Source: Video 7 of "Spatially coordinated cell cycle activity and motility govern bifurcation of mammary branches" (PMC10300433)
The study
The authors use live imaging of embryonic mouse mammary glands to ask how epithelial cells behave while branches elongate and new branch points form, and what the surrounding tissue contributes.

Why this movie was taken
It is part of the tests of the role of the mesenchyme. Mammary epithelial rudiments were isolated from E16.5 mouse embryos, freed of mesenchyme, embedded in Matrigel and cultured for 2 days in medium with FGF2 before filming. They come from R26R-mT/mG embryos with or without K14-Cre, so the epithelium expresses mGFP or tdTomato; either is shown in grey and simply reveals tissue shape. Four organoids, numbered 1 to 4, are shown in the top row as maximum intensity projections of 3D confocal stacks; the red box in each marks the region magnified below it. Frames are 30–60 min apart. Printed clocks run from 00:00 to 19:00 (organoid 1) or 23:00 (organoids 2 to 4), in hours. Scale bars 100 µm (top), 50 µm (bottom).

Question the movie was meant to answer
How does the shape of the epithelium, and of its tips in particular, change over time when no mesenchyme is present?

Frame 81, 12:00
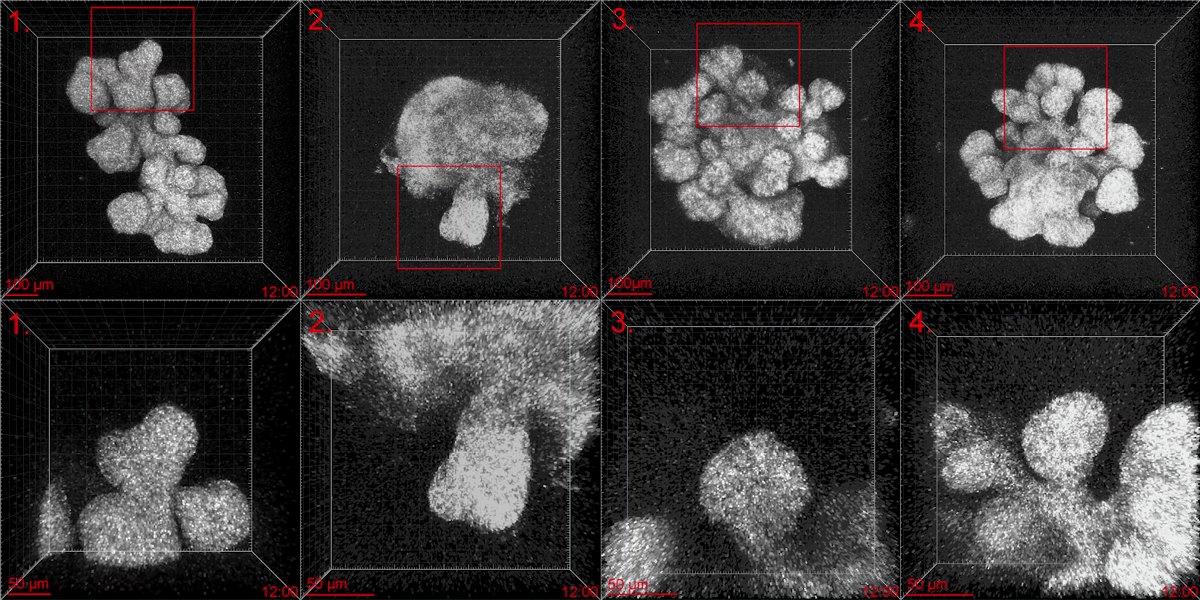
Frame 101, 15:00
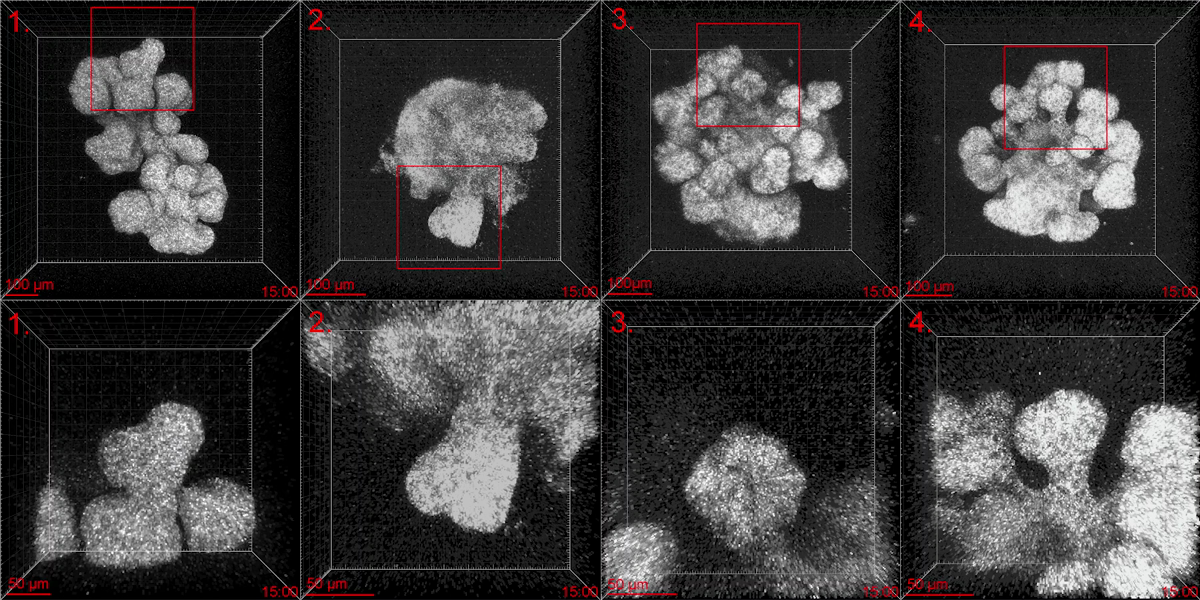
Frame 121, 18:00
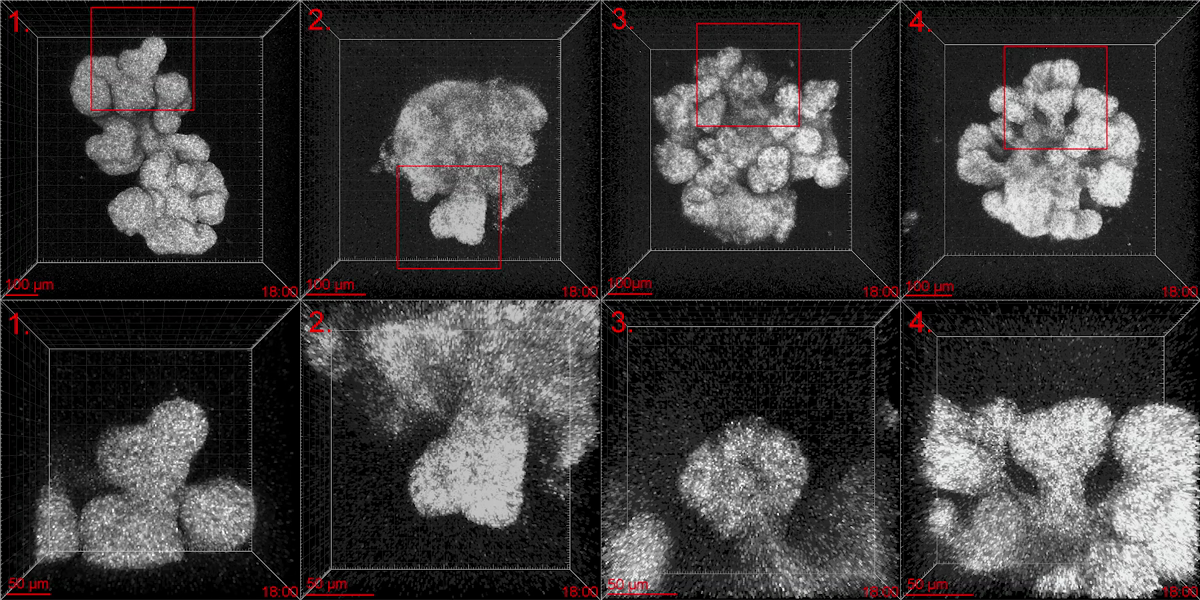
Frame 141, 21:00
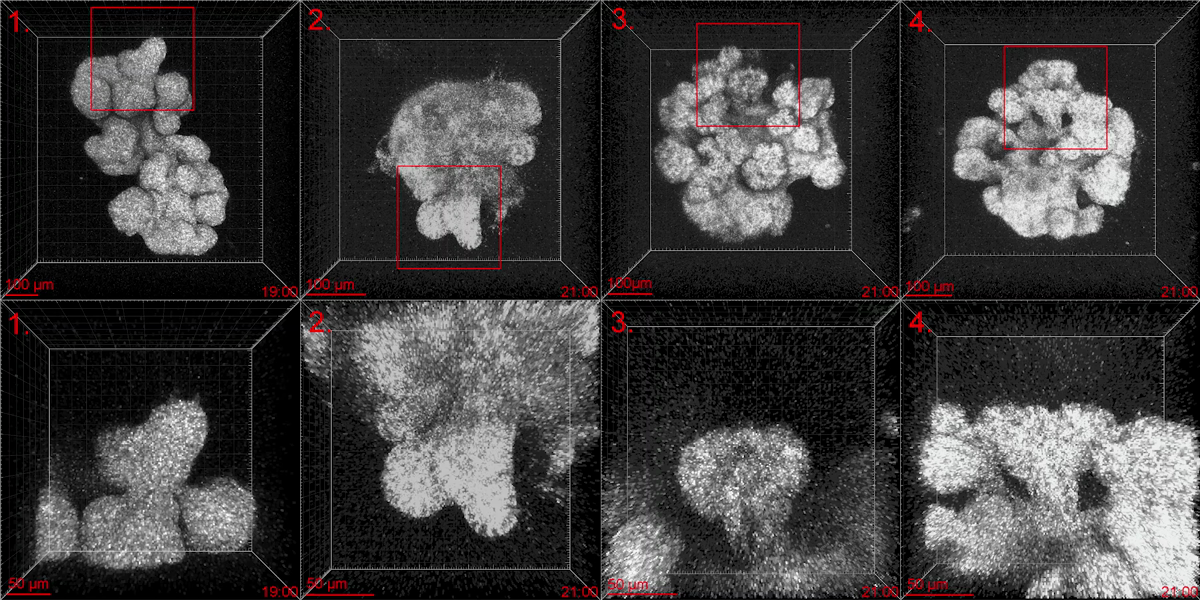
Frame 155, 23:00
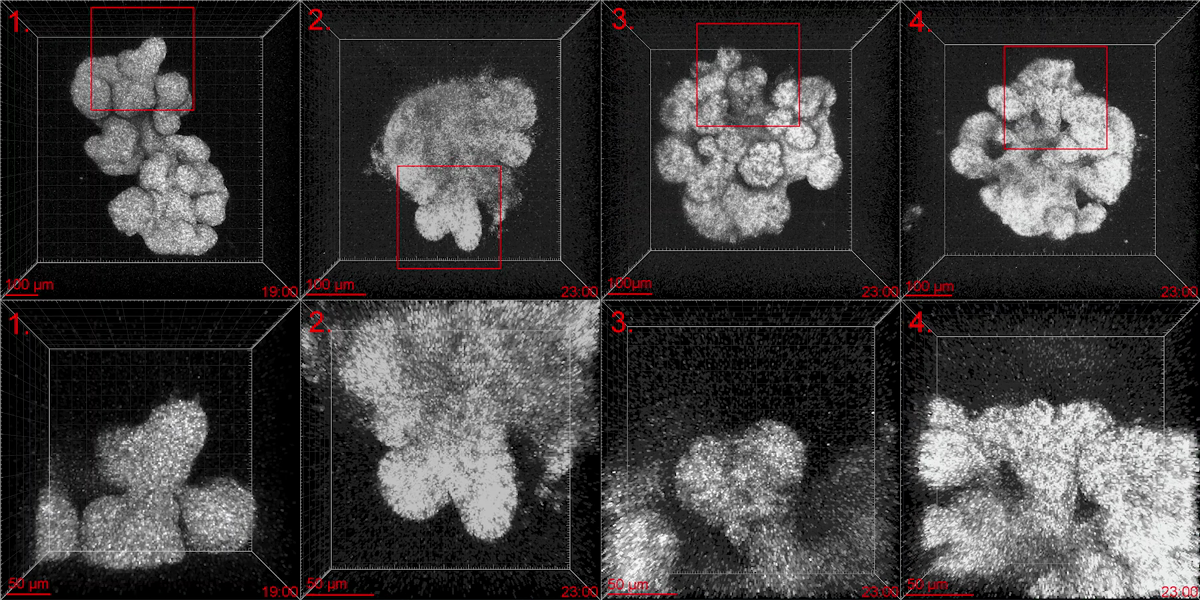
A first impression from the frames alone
Late switch to fine scalloping, with several shallow bumps per bud in place of one two-way cleft. From about 17:00 many bud surfaces become bumpy on a finer scale. Organoid 4's fan and its large lobe carry several small scallops, buds of organoid 3 facing the viewer look like rosettes, and organoid 2's body becomes knobbly. Earlier lobing was mostly one groove between two large lobes. Onset at a similar time in separate organoids suggests a change with culture time: altered surface tension or matrix, budding by local cell-matrix adhesion as described for stratified salivary epithelium, or a surface growing faster than its interior and buckling. The scalloping is seen; its cause is inferred.

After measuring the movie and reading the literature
One bud gains several lobes; no general switch
In mammary tissue grown without its surrounding connective tissue, 1 of 6 buds followed to the end of the film clearly went from two lobes to five or six shallow ones, but the samples showed no shared, simultaneous change to fine scalloping.

What cannot be tested comes first. The file holds projections of a membrane reporter, so depth, cell number, basement membrane and the effect of culture age are out of reach, and no other movie of the paper is mesenchyme-free. The cause of any lobing is therefore untested.

Embryonic mammary epithelium stripped of mesenchyme keeps branching in Matrigel. The first reader saw many buds, in separate organoids, trade a two-way cleft for fine scallops from about 17:00. I find this clearly in 1 of 6 buds followed to 23:00.

That bud faces the viewer in organoid 3. Two abutting lobes form a two-lobed mass by 12:00; notches open below at about 16:00-18:00 and above at 19:00-20:00. Its lobe count goes from 2-3 to 5-6, and its fine outline amplitude from 0.021 of the radius in three successive windows to 0.043 and 0.053. Lobes are about 50-60 um apart and hold position over 90 minutes. Contrast is a poor explanation, since brightness had plateaued. Because it began as two lobes, merging or rotation of small buds remains possible.

The other five buds end with 2-3 lobes. Clefts per mm of outline show no shared late rise; organoid 4's falls as buds crowd. Its large lobe had three scallops at 00:00 and lost them by 03:00-06:00. Its top edge peaks at three notches and returns to one or two. Organoid 3's magnified bud looks like a rosette in mid-film but ends with one two-way cleft.

Some measurements lean the other way. Persistent face-on fine relief rises in 2 of 6 buds, the organoid 4 bud's outline amplitude rises modestly, and two buds have five lobes for a time before returning to three. An angular texture measure rose late in all six against one baseline, in four against another. Mild roughening of some buds is possible; a shared switch is not shown.

My reading is continuing, unsynchronised splitting and budding in a crowding culture, with one bud clefting several times in quick succession. The paper calls the patterning atypical and dense, Fig. 8H labels organoid 4's 'fan' a bifurcation beside outlined neighbours, and Fig. 4M shows a control rudiment gaining many knobs over a day. Mesenchyme-free salivary rudiments are known to cleft in Matrigel, and E16.5 mammary rudiments to form large trees. What is left as new is one multi-lobed mammary bud.

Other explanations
1) Shared culture-age switch to finer lobing: about 10%. For: 1 of 6 buds clearly, weaker signs in 3D, 3E and 4R. Against: lobe counts stay at 2-3 at the end in 5 of 6 buds; no shared rise in whole outlines. The decisive test, starting imaging at different culture ages, cannot be run here.
2) Surface buckling or adhesion-driven budding, as in salivary epithelium, behind bud 3A: about 30% for that bud, untested (no nuclei, basement membrane or force data). The authors found inner-to-basal movements rare and thus unlikely to contribute to buckling, in data from glands with mesenchyme.
3) Contrast or saturation: about 3%; intensity plateaus after 12:00.
4) Single cells, noise or tracing error: about 5% for 3A (lobes about 50-60 um apart, 90-min correlation 0.79); likely for part of the transient counts in 3D.
5) Two or more small buds merging or rotating into view, not one bud clefting: about 25% for 3A, because it began as two abutting lobes and depth is not available.
6) Internal dim centre (early lumen or fold) read as a rosette in organoid 3's magnified bud: about 30%; seen at about 18:00, but the core/rim ratio is too noisy to establish it.

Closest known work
Nearest: PMC10300433 (source; opened in passages): same movie, dense atypical branching and tip splitting. What is left as new is only one bud with 5-6 lobes.
PMC10959526 (opened in passages): same E16.5 mesenchyme-free Matrigel rudiments, large branching trees in 3 days; lateral branching versus tip clefting counted in tissue recombinants. No fine-lobing switch found in the passages.
PMC10112963 (opened in passages): adult mammary organoids in Matrigel/collagen with FGF2 bifurcate and cells slow at the cleft; different age and matrix.
PMC5954160 (opened in passages): mesenchyme-free salivary rudiments in Matrigel form clefts, attributed to differential peripheral growth and buckling-folding; different organ, mechanism tested there and not here.
Wang et al. 2021 (salivary budding): known only as cited in the source; not opened.

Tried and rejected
Global curvature-peak counts: dominated by cell-scale roughness and projection contours, no trend. Organoid 4's magnified bud merges with neighbours in segmentation from frame 68; those shape values were discarded. Core/rim ratio as lumen test: too noisy. Angular texture: mixed, baseline-dependent. Loose bump counts: do not separate 3A from other buds, replaced by prominence counts. Harmonic 4 was dropped because the two-lobed shape leaks into it. Organoid 1 after frame 131: frozen panel. One script returned no output and was rerun lighter. Tests that could not be run: depth-resolved outline, nuclear or basement membrane labels, imaging started at different culture ages.

